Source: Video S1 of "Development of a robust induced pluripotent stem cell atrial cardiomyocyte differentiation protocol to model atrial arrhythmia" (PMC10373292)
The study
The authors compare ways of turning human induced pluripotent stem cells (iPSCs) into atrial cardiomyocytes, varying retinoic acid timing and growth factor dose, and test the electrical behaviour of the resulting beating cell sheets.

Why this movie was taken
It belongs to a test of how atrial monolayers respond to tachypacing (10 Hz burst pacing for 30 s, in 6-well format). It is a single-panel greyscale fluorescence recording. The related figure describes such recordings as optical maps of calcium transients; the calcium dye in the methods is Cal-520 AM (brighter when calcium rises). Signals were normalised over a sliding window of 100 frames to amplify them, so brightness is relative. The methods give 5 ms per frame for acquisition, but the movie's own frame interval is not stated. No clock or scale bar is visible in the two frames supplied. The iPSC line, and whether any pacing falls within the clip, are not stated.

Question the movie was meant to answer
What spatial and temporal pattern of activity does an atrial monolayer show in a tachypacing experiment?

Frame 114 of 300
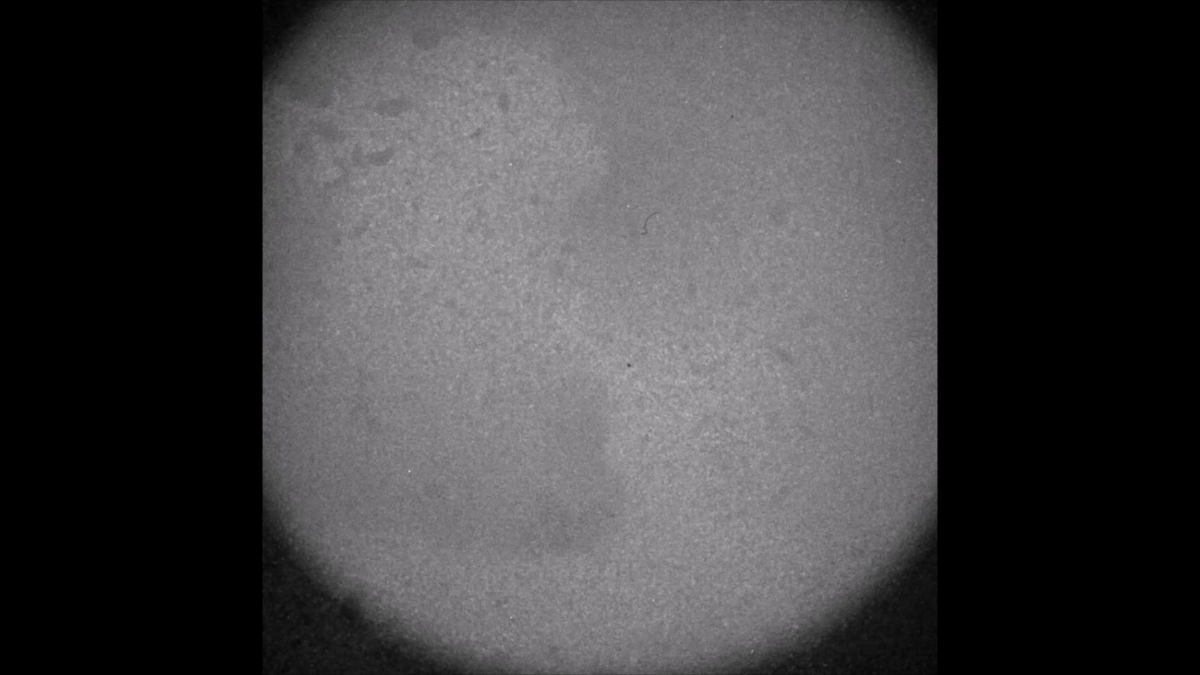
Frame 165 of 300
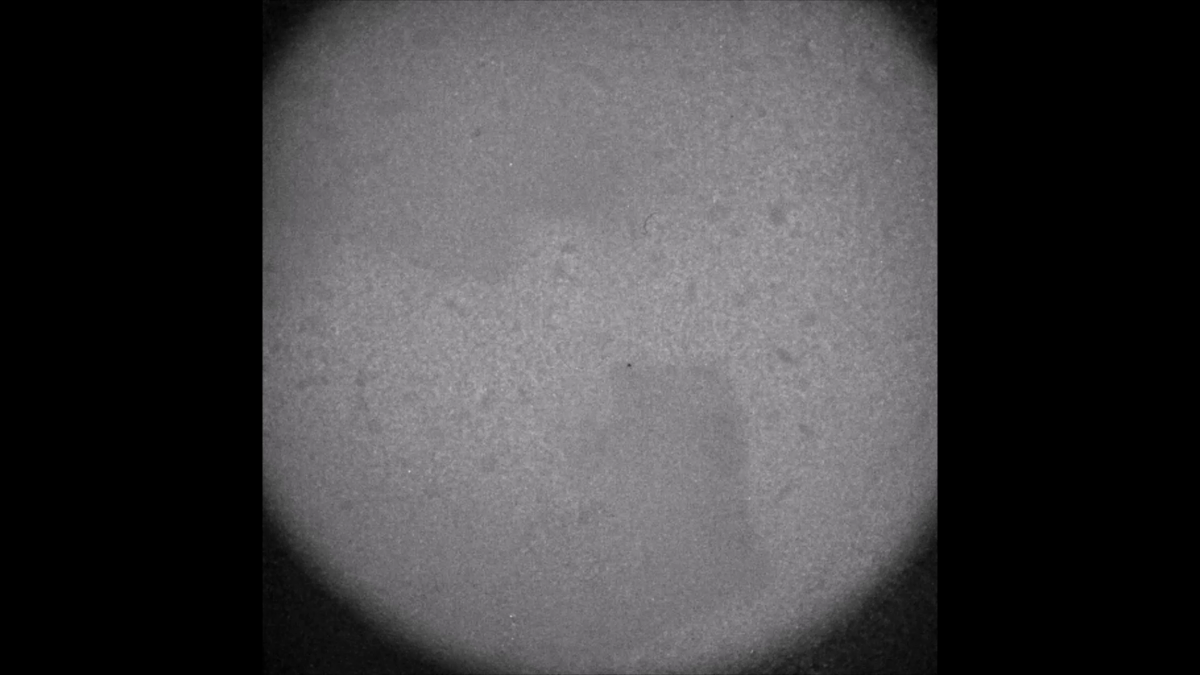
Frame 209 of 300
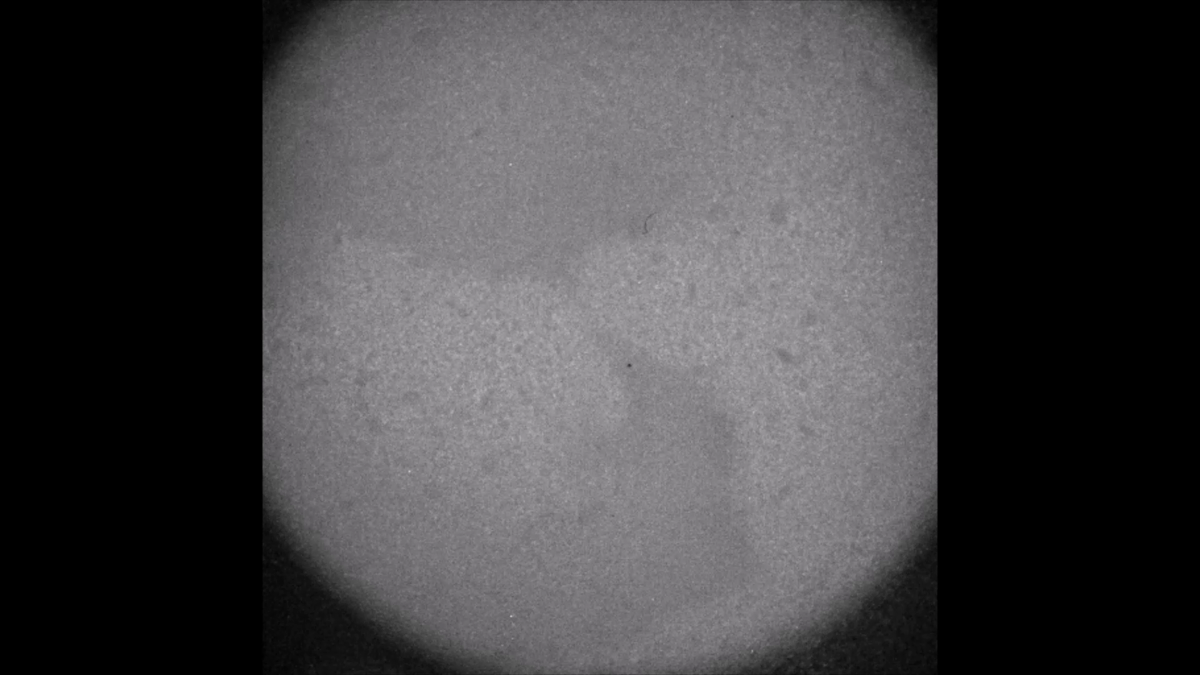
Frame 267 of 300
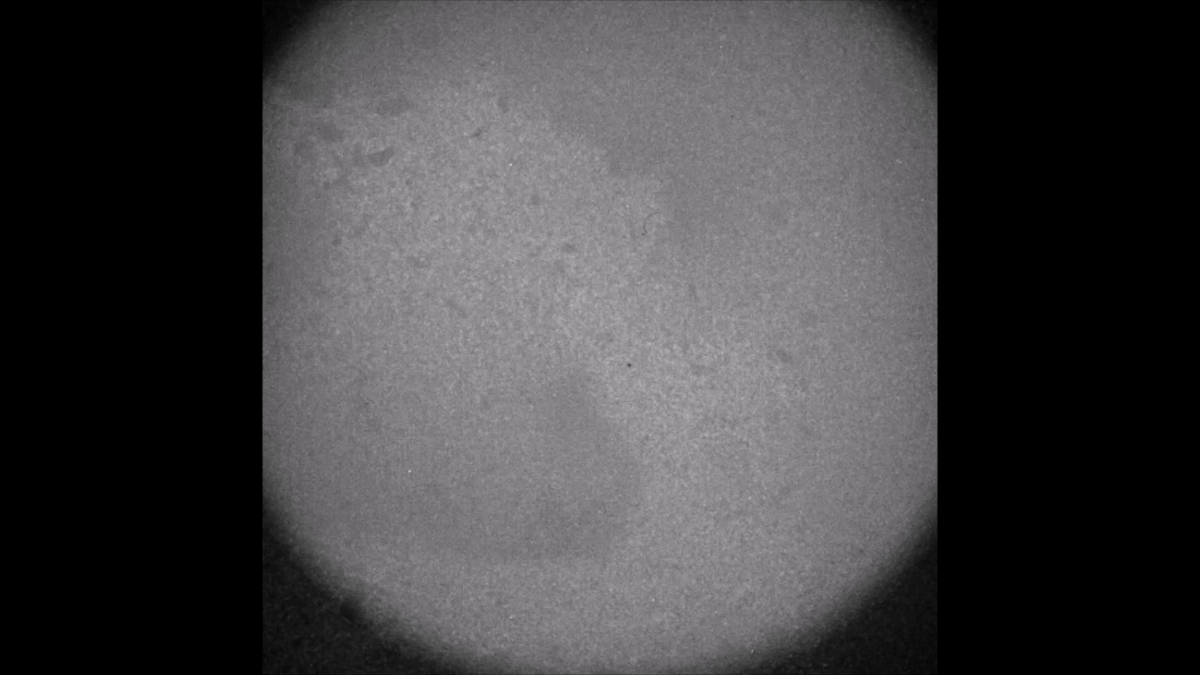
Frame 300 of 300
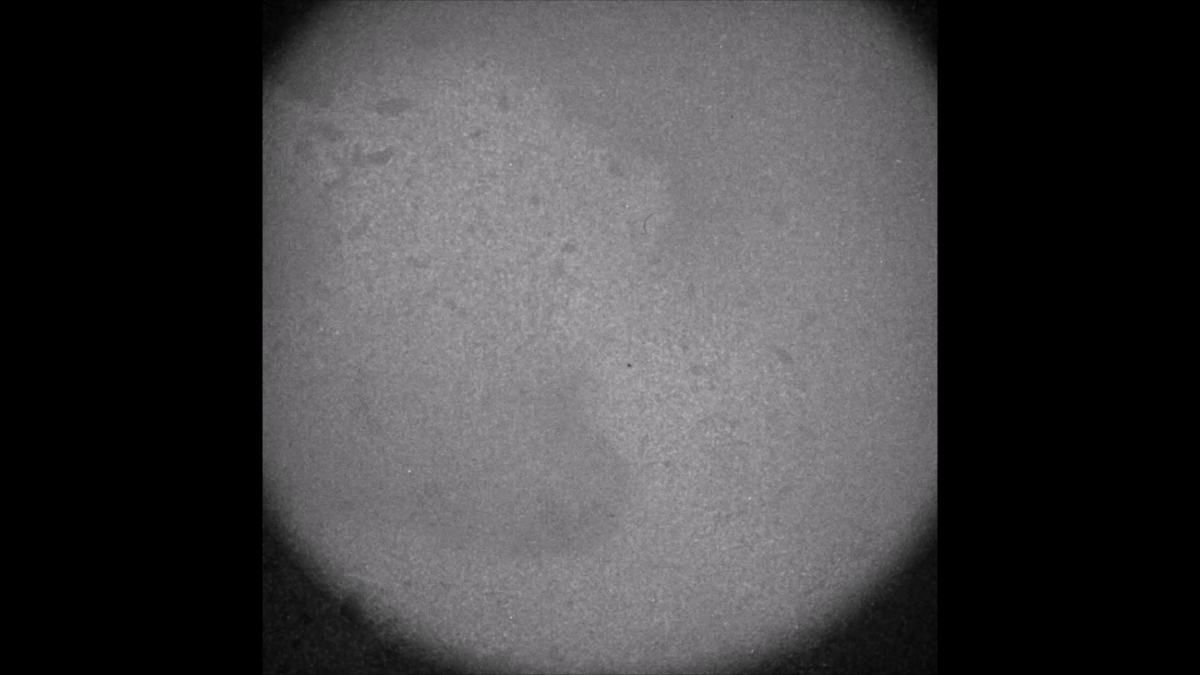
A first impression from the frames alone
The relocation looks like a partial clockwise orbit of the two rotors, with contraction, rather than independent drift. The upper pivot moves toward the far flank while the lower one moves up and toward the near flank. The line joining them therefore tilts clockwise, the same sense in which both rotors spin, and the spacing shortens (compare frames 120 and 163 with 209, 231, 240 and 274). In generic excitable media, nearby same-handed spirals can interact, and some models form bound pairs that orbit. The movie may show such a pair rotating part of a turn and then stopping. It also qualifies the authors' description of stationary rotors: the rotors are stable, but not stationary throughout. That the pair is bound is inference; tissue heterogeneity could give the same displacements by chance.

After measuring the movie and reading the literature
Two same-handed rotors shift, one after the other
In one sheet of lab-grown human atrial heart cells, two electrical whirlpools turning the same way stayed put for about 15 turns and then moved, one after the other, to new places; the line between them tilted by 37 degrees, but the movement does not look like two bound whirlpools orbiting each other.

Tests that came out against or are missing come first. A partial orbit needs both rotors to move together about a shared centre; they did not. It also needs repeats in other same-handed pairs and a comparison with single rotors; only one pair, one event and one clean recording are available.

What is seen: after tachypacing, this human atrial sheet carries two rotors that both turn clockwise, in 300 of 300 frames. For about 15 rotations they sat still, with the joining line at 88 degrees (SD half a degree) and a spacing of 73 pixels. Then the upper one went right by about 29 pixels and the lower one up and left by about 19, tilting the line 37 degrees clockwise. The tissue texture did not move, and the authors' phase map, Video S3, shows the same event. The rotors are therefore long-lived but not stationary throughout.

The large steps came in sequence. During frames 180-200 the upper rotor produced 14.7 degrees of turn and the lower one 0.1; the lower followed two to three rotations later. Before that, both crept the same way by 4-5 pixels while the axis turned slightly against the spin. Spacing fell, recovered beyond its start, and fell again. The midpoint moved about 10 pixels, and velocities were only weakly opposed. Video S3, best aligned at about 68 frames' shift, runs past the end of this clip and shows no further turn, possibly some return.

Some measurements lean the other way. Randomly re-orienting the two paths gives a clockwise turn as large in only 2.5% of trials, though the feature was chosen after viewing. The delayed speed correlation is 0.81, though two single bumps must correlate at some lag. In Video S2, 9 of 12 overlapping same-handed segments turn with the spin, but 16 of 16 long-lived singularities drift down the image, so shared drift could do this.

The best reading is stepwise relocation of functional cores. Vacated sites regained near-normal signal and new sites were normal before, so no permanent visible block held the cores. The cause of release, and any link between the two steps, are untested.

The paper calls the singularities stable and says they 'eventually collide'; I saw no collision in S1. Figure 5 shows the oblique arrangement seen after the move. Core drift is a known idea, and the nearest paper opened left core meander unassessed.

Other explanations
1. Bound same-handed pair in partial orbit (reader): about 7%. For: net clockwise turn matches the spin, net displacements partly opposed, random-path chance 2.5%. Against: sequential large steps, opposite turn and shared creep before, non-monotonic spacing, moving midpoint, arrest, and no further turn in S3 to S1-equivalent frame 361 (126-129 deg at 251-262, then 114-121 at 306-361, with S3 scatter about ±5 deg; S3 spacing widens again to 63-71 px at 339-361).
2. Delayed interaction, the upper move dislodging the lower core: about 15%. For: order, delay of about 3 rotations. Against: the lower was already creeping before the upper's large step; 1 event.
3. Chance independent steps: contained in the best explanation. Random re-orientation of both paths gives 2.5% one-sided, 4.9% two-sided, 1.4% with the contraction. This counts against pure chance, but the feature was chosen after viewing.
4. Dish motion, splicing or phase-analysis artefact: under 2%.
5. Ordinary cyclic meander: under 3%; tracks vary by about 1 px for 15 rotations, then one 29-px move.

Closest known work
Nearest opened: PMC5509676, rapid-pacing-induced stable rotors in human ESC-derived atrial sheets; core meander 'not assessed' owing to limited recording times. Same class of preparation. Left as new: one tracked, sequential relocation of a same-handed pair.
PMC6004038 (opened): HL1-6 atrial monolayers; cores are fixed lines or groups of blocked cells; notes that rotor theory lets cores drift.
PMC10896354 (opened): simulated cardiac spiral tips; close annihilating pairs are always opposite-handed; does not treat same-handed orbit.
PMC7780813 (opened by word search only): no match for rotor, spiral, reentr or drift.
PMC6195347 (abstract only): spiral cores dragged by light in rat atrial monolayers; imposed, not spontaneous.
PMC4637448 (abstract only): spontaneous spiral drift in simulated human atria.
Interaction and multi-arm spiral work known to me from memory was not retrieved, so absence from print is not established.

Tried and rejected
Simultaneous orbit: rejected by turn decomposition and lag. Continued orbit after the clip: none in S3. Landing on a pre-existing low-amplitude patch: new sites were normal beforehand, which also removes visible support for a heterogeneity cause. Image drift: zero. S2 as support for spin-sense turning: 9 of 12 segments, confounded by shared drift in 16 of 16 tracks. Narrow filter: edge errors in frame 1, wide filters used instead. Random re-orientation: 2.5%, against pure chance but post hoc. S3 alignment: fitted x and y scales differ (0.20 and 0.33) and neighbouring offsets fit almost equally well, so the 68-frame shift is approximate. Not run: step order in S2 pairs; no isolated-rotor recording exists here.

